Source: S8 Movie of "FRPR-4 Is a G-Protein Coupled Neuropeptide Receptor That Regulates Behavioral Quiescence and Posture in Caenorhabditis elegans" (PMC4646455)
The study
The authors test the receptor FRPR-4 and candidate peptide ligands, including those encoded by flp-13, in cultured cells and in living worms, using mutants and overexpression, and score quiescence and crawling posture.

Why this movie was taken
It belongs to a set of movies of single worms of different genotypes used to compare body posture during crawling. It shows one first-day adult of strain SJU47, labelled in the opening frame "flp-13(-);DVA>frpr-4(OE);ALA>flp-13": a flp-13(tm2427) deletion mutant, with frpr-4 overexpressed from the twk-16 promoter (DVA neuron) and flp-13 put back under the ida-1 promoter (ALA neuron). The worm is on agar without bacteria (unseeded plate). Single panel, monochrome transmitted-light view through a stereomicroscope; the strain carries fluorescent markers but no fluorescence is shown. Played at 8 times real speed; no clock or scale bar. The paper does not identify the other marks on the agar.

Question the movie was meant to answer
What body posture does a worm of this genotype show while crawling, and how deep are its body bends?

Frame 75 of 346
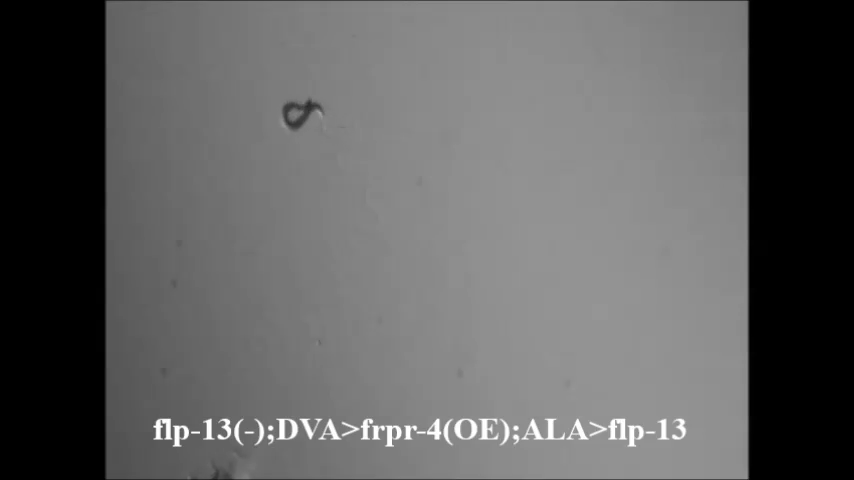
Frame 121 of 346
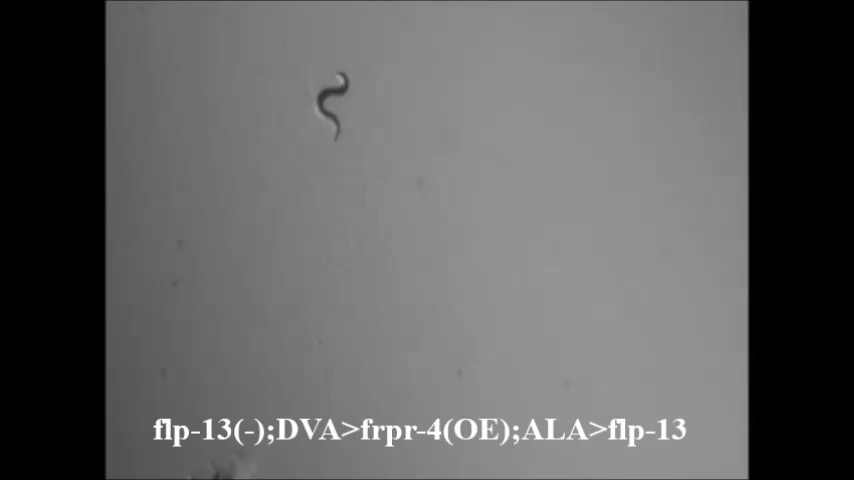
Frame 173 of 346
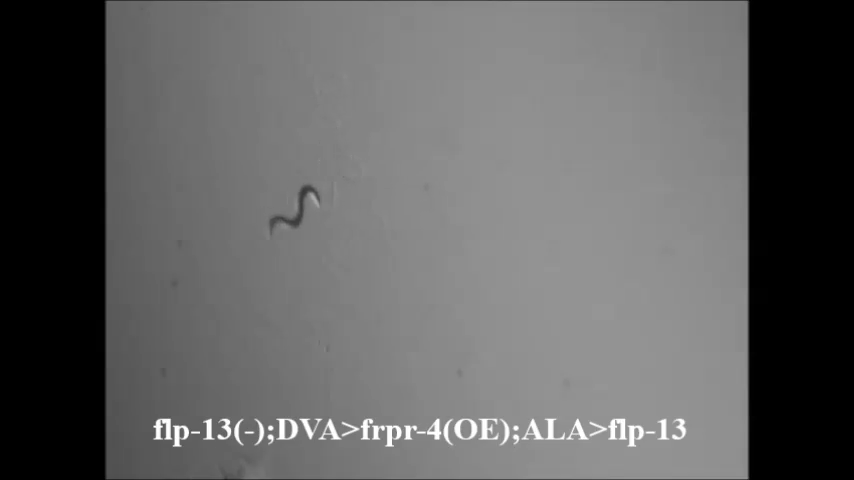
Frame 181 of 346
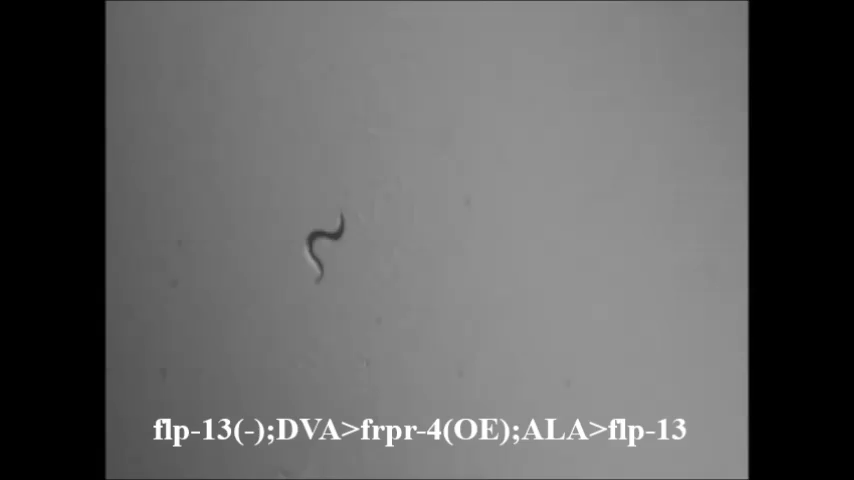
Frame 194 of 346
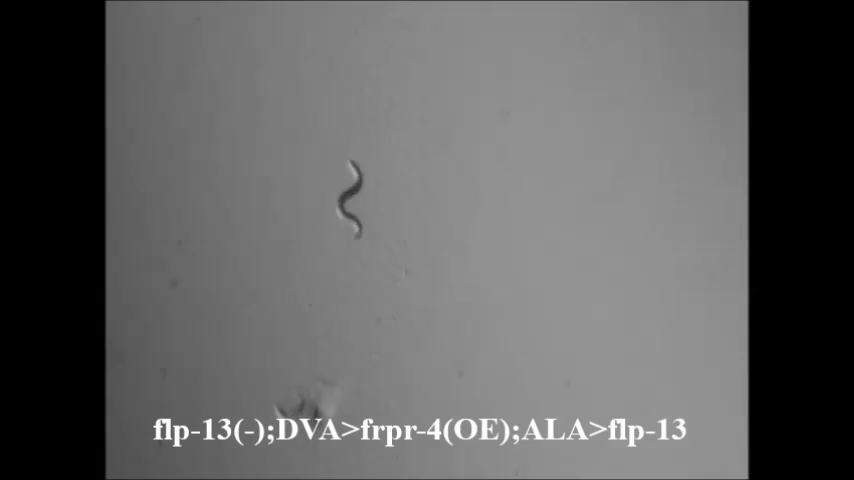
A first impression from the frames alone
Each loop turns the worm by roughly a quarter turn in the same rotational sense, and four loops bring it back near its starting heading. Using the grooves to find the tail, the worm heads roughly one way at frame 61. It has turned by about a right angle at 86, again at 103 and again by 129, after three successive loops. After the loop near 146 it is back near its first heading (frames 155-172). The later loops appear to add turns in the same sense (about 206 to 232, 232 to 249, 258-270 to 292). From other work, classic omega turns usually follow reversals and reorient worms by much larger angles. These loops therefore look more like an exaggerated half-cycle of crawling that steers by a fixed amount. The notes record the side bias and turning in place, but not the repeated angle. If it holds, excess one-sided bending acts as a quantised steering step and would make the worm circle.

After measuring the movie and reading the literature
Looping worm mostly keeps turning one way
One worm with unusually deep body bends closed eight loops, all on the same side, and seven of the eight left it heading further round in the same direction, by very roughly a right angle but not by a fixed amount, while a worm of a related strain circled just as far with no loops seen.

What could not be tested comes first. I could not follow the midline inside the loops, did not measure bend depth there, and could not tell ventral from dorsal. Each genotype is one worm.

This worm overexpresses the FRPR-4 receptor from a DVA promoter, with flp-13 restored in ALA, and bends deeply. The reader proposed that every closed loop is a fixed quarter-turn steering step. I measured body heading in frames before and after each loop.

All eight loops curl to the same side. Averaged over the crawling between loops, seven of eight leave the worm turned clockwise, by 60 to 104 degrees, or up to about 140 for loop 5 with a nearer starting window; the eighth nets 38 degrees the other way. From extreme to extreme the steps are 43 to 152 degrees (mean 106, SD 31, n=8). The first four add to 302 degrees, 58 short of a full return. So same-way turning is real here and averages near a right angle. A fixed step is not supported, although my error of 20-40 degrees would let six of the eight share one value.

The reading I prefer is deep crawling with a one-sided bias: the net turn is the excess of one side's bend over its neighbours (inference). The eighth loop, beside large opposite swings, fits. So does one open bend in the DVA>frpr-4 worm (S6), which turned it about 115 degrees without closing. Against it, four open loop-side swings in this movie turned the worm only 10 to 40 degrees, clearly less than most loops, and the two S6 loops are alike (133 and 124 degrees).

S6 repeats the same-sense turning in two of two loops, but not the quarter turn. The flp-13-deleted worm (S7) shows no loops in sampled frames and still circles about 454 degrees. Circling therefore does not need loops and may belong to the individual. The one wild-type omega turn compared followed backing and turned about 155 to 165 degrees. Loops or coils in S4 and S5 were seen but not measured.

The source paper plots mean bend angle (Figs 3 and 5) and, in the passages seen, nothing on heading or side. The nearest work, on the DVA peptide NLP-12, already reports steep bends in forward runs that reorient the worm (PMC8626090). What remains is a small, same-sided instance in one FRPR-4 worm. Scoring dorsal and ventral bends separately in the ten or more worms filmed per genotype would decide whether it has to do with the receptor.

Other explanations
1) Constant steering step per loop (reader's reading), about 12%. For: 6 of 8 net steps lie within -60 to -104, within my error of one value; the 2 S6 loops agree with each other; open swings turn far less (4 of 4). Against: loop 8 (+38 net, -43 gross), loop 5 (-152 gross, up to about -140 net); S6 differs from S8 in size; 1 open bend in S6 turns as much as a loop.
2) Omega/delta-type turns of local search off food, made without reversals, about 18%. For: unseeded plate; wild-type deep turns are ventrally biased, hence one-sided (PMC5030097); forward reorientations >50 deg are a recognised class (PMC8626090). Against: loops 1-3 come in almost consecutive cycles; the only omega compared (N2, n=1) followed backing and turned about 155-165 deg. Body side, the test that would separate this, was not read.
3) Plate, optics or splicing artefact, about 5%. For: the stage was moved several times. Against: body angles do not depend on stage shifts; no splice was needed to explain any of the steps.
The source of the side bias (genotype or this individual) is a separate question and cannot be told at n=1; S7 circling without loops favours the individual or a general bias.

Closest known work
Nearest: PMC8626090 (opened by keyword): ckr-1(OE) worms make bends approaching 200 deg in forward runs that 'often produced spontaneous reorientations during forward movement and sometimes elicited sustained coiling'; nlp-12(OE) gives loopy movement with more trajectory changes. Same: deep bends in forward runs turn the worm, in the pathway of a DVA peptide. Left as new: only that in one FRPR-4 worm successive loops are same-sided and mostly turn it the same way; the passages seen do not give this.
PMC4148232 (opened by keyword): nlp-12 overexpression more than doubles high-angle turning and gives bouts of coiling; no side or per-loop angle in the passages seen.
PMC5030097 (opened by keyword): wild-type omega and delta turns, ventrally biased; here loops in near-consecutive cycles.
PMC3391229 (not opened; opening seen): head-generated curvature wave describes trails.
PMC4646455 (source): bend depth only.

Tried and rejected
Deformable-midline fit through the crossings: overlays showed lost heads and false curls, not used. Exact return after four loops: 58 deg short. Fixed step: not supported (loops 5 and 8), though six of eight net values would fit one. Loops as the sole cause of circling: weakened by S7. Segmentation that locked onto the frame border discarded; checks gave no result. N2 head labels at frames 228-234 are wrong (worm still backing head-up); only values before about 224 and after about 246 are used. Not run: turn angles in S4 and S5, bend depth inside loops, per-cycle turn in S7, body side.

